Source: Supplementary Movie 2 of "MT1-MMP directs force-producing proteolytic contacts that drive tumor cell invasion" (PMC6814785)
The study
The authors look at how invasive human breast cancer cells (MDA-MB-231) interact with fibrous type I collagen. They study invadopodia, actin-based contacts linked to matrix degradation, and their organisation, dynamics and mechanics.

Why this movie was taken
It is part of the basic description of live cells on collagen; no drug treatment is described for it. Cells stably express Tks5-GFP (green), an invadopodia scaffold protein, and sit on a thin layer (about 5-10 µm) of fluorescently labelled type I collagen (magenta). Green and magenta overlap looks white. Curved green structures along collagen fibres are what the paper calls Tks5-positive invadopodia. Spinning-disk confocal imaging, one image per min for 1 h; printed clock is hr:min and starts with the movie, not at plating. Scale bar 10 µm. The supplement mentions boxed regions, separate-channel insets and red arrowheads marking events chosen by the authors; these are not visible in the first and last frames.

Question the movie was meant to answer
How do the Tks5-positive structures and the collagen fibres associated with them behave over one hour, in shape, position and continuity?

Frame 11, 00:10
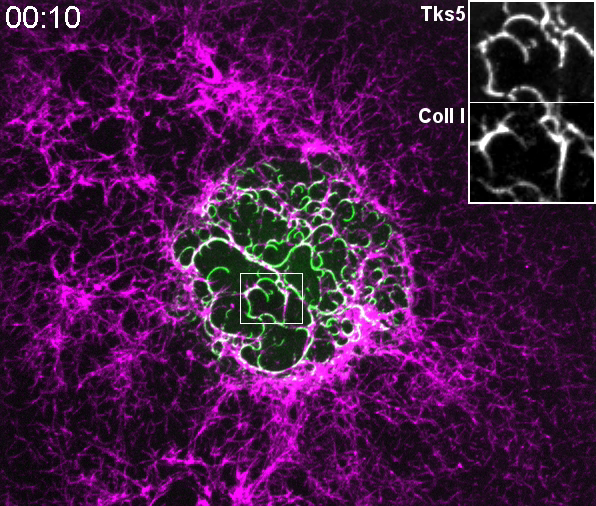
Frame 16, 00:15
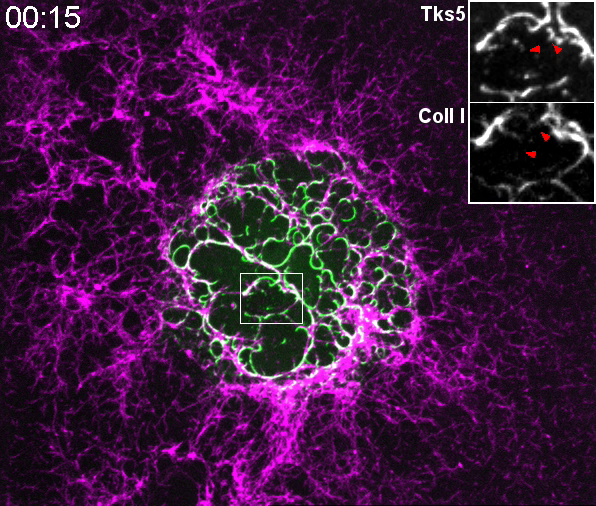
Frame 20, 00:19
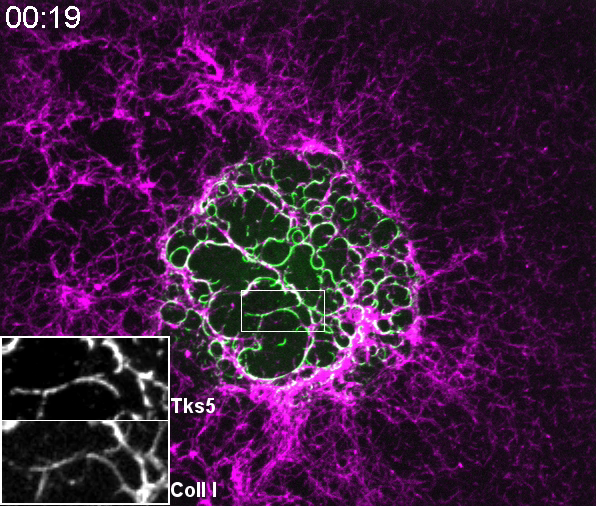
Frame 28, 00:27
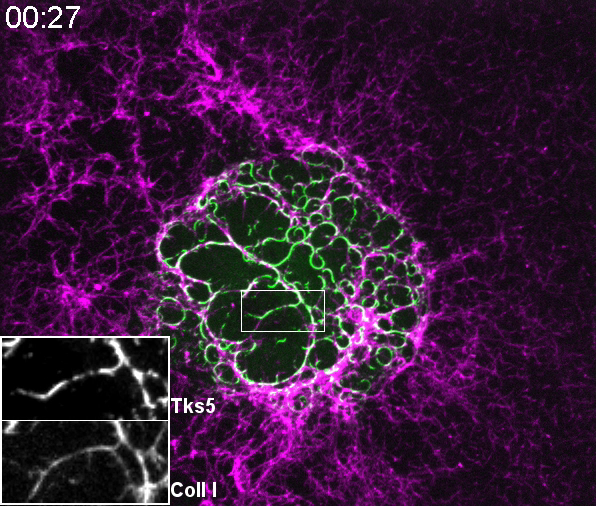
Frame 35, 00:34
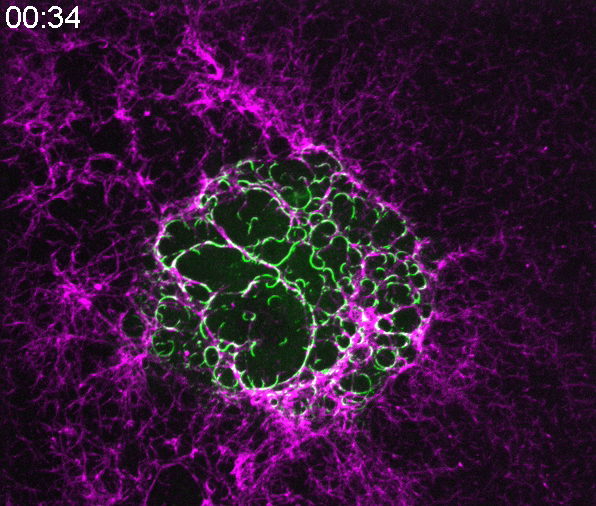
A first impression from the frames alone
Invadopodium switches branch at a fibre junction and leaves intact collagen behind. Frames: at 00:19 Tks5 covers the arch and a side branch while the linking strand is nearly bare. By about 00:23 the linking strand is covered and the descending limb has lost Tks5, though its collagen is still visible. A similar shift occurs in the first five minutes (frames 1-6), when a U-shaped contact spreads along a second strand and leaves puncta on the first. Inference: scaffold loss is not simply a result of losing the substrate. The contact may choose the branch under higher tension or with the more favourable angle, as a path-finding step at network nodes. Alternatives are sliding of the whole contact, or independent loss and gain that happen to coincide.

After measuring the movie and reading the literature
Invadopodium leaves a visible fibre; no switch shown
At one three-way collagen junction in one cell, the Tks5 scaffold leaves one strand within about five minutes while that strand stays visible, but the neighbouring strand shows no clear gain: it mainly shortens until its bare gap closes.

No test of cause was possible here: tension, z-position and scaffold identity were not measured, and the one proxy tried, limb bowing, did not track Tks5 coverage.

The reader saw a real event, clear at 1 node in one cell. At 00:19 the Tks5 contact covers the arch and the upper part of its descending limb, while the strand linking the arch to the thick crossing fibre has a gap. From 00:22 the link is continuous, and by 00:24 most limb Tks5 is gone while its collagen strand remains. Limb coverage falls from 14.5 to 5.5 px between frames 20 and 25. Mid-limb collagen is flat, though median limb collagen falls 14% by frame 24 and 35% by frame 31, so some digestion is possible. Cell green is flat and the stem does not dim, so bleaching and global defocus do not explain it.

That Tks5 can leave collagen that is still there is supported. That the contact switches branch is not. At frame 20 the link already carries Tks5, entering from the crossing fibre and as a stub at the arch. The node then slides towards that fibre and the link shortens from 13.1 to 6.0 px; covered length goes from 9.5 to 6.0 px and integrated Tks5 from 1585 to 1152. So the link becomes covered mainly because its bare stretch disappears. Against this, a second tracing shows a 10% rise over frames 22-24, and near-saturated display could hide more; local filling of about 0.6 µm is possible.

The earlier event (frames 1-6) is the better case for paired loss and gain: vertical strand 206 to 161, lower strand 134 to 183. But the lower strand was already labelled and the vertical one stayed over 75% covered until frame 9. Across tracked junctions, exchanges exceed chance in 0 of 4 movies, Movie 7 being too sparse to judge. The count detects spiked-in swaps but did not score this node as a switch, so rare switching is not excluded.

The source paper uses what appears to be this arch for rupture. Fig. 2c seems to show the same node with a Tks5-free side branch, uncommented. Supplementary Fig. 1 was read only as a legend. Invadopodia-free segments and turnover are known there and in a follow-up on caveolae. What is left as new is one case of loss from an unbroken branch at a node: a modest new case of known dynamics.

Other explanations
(1) Active branch choice or path-finding. For: coincidence in time; early event; small link rise in one tracing. Against: no net link gain over frames 20-25, link already covered from the far end, exchanges at chance in 0 of 4 movies. Weakness: the survey tracks short moving nodes poorly; at the known node it registered limb loss (-55 to -110) but not the start, and it never scored this event as a switch. Tension and angle preference were untested. About 0.12.
(2) Sliding of the whole contact round the node. For: node moves about 6 px. Against: limb Tks5 fades from its end and no extra signal accumulates on the link. Untested without photoconversion. About 0.08.
(3) Limb leaves focus, or the membrane leaves the limb. Against focus: mid-limb collagen is unchanged in frames 20-24. A sub-micron gap between membrane and fibre cannot be excluded; no z data. About 0.08.
(4) Loss follows partial digestion or slackening of the limb. For: median limb collagen falls 14% by frame 24 and 35% by frame 31. Against: mid-limb collagen is flat while Tks5 falls. About 0.05.
(5) Bleaching, scaling or compression: flat cell green, brighter stem. Below 0.02.
(6) Straightening of the limb: bow did not follow coverage (rho -0.18, p 0.50), noisy traces; neither supported nor excluded.

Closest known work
Nearest: PMC6814785 (source, opened): same cells and movie; dynamic invadopodia, invadopodia-free fibre segments, disassembly after rupture or drugs. Left as new: one unremarked case of loss from an unbroken branch at a node.
PMC10709148 (opened, passages): same system; invadosomes on bent and caveolae on straight segments, alternating along fibrils and changing with time. Same: Tks5-free stretches of fibril are a known state. Differs: no junction event in the passages read.
PMC7480108 (opened, passages): TKS5/FGD1 invadopodia are highly dynamic and clear collagen; no junction behaviour in the passages read.
Other search hits were not opened; none has this in title or opening.

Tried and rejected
Curvature test: limb bow against coverage, no relation. Junction survey version 1 (long branches, 4 min) did not find the known node; main 3 vs 3.6, Movie 1 6 vs 4.2, Movie 3 0 vs 1.2 switches; its sibling correlation in the main movie was weakly positive, 0.08. Version 2 (shorter branches, 1, 2, 4 min) sees part of the known limb loss. A 5% spike-in of swapped branches raised switches from 19 to 128 (main, 1 min), so the count works once a node is tracked; the sibling correlation barely responds to the spike-in and carries no weight. Losses with collagen kept (50 of 51 main, 40 of 40 Movie 1, 17 of 17 Movie 3) are not used as a rate, because tracking needs persistent collagen. Candidate switches checked by eye at Movie 1 (134,164) and main (388,315) and (353,338): a closing ring beside a persistent magenta strand, and crowded reshaping collagen; none is a clean switch.

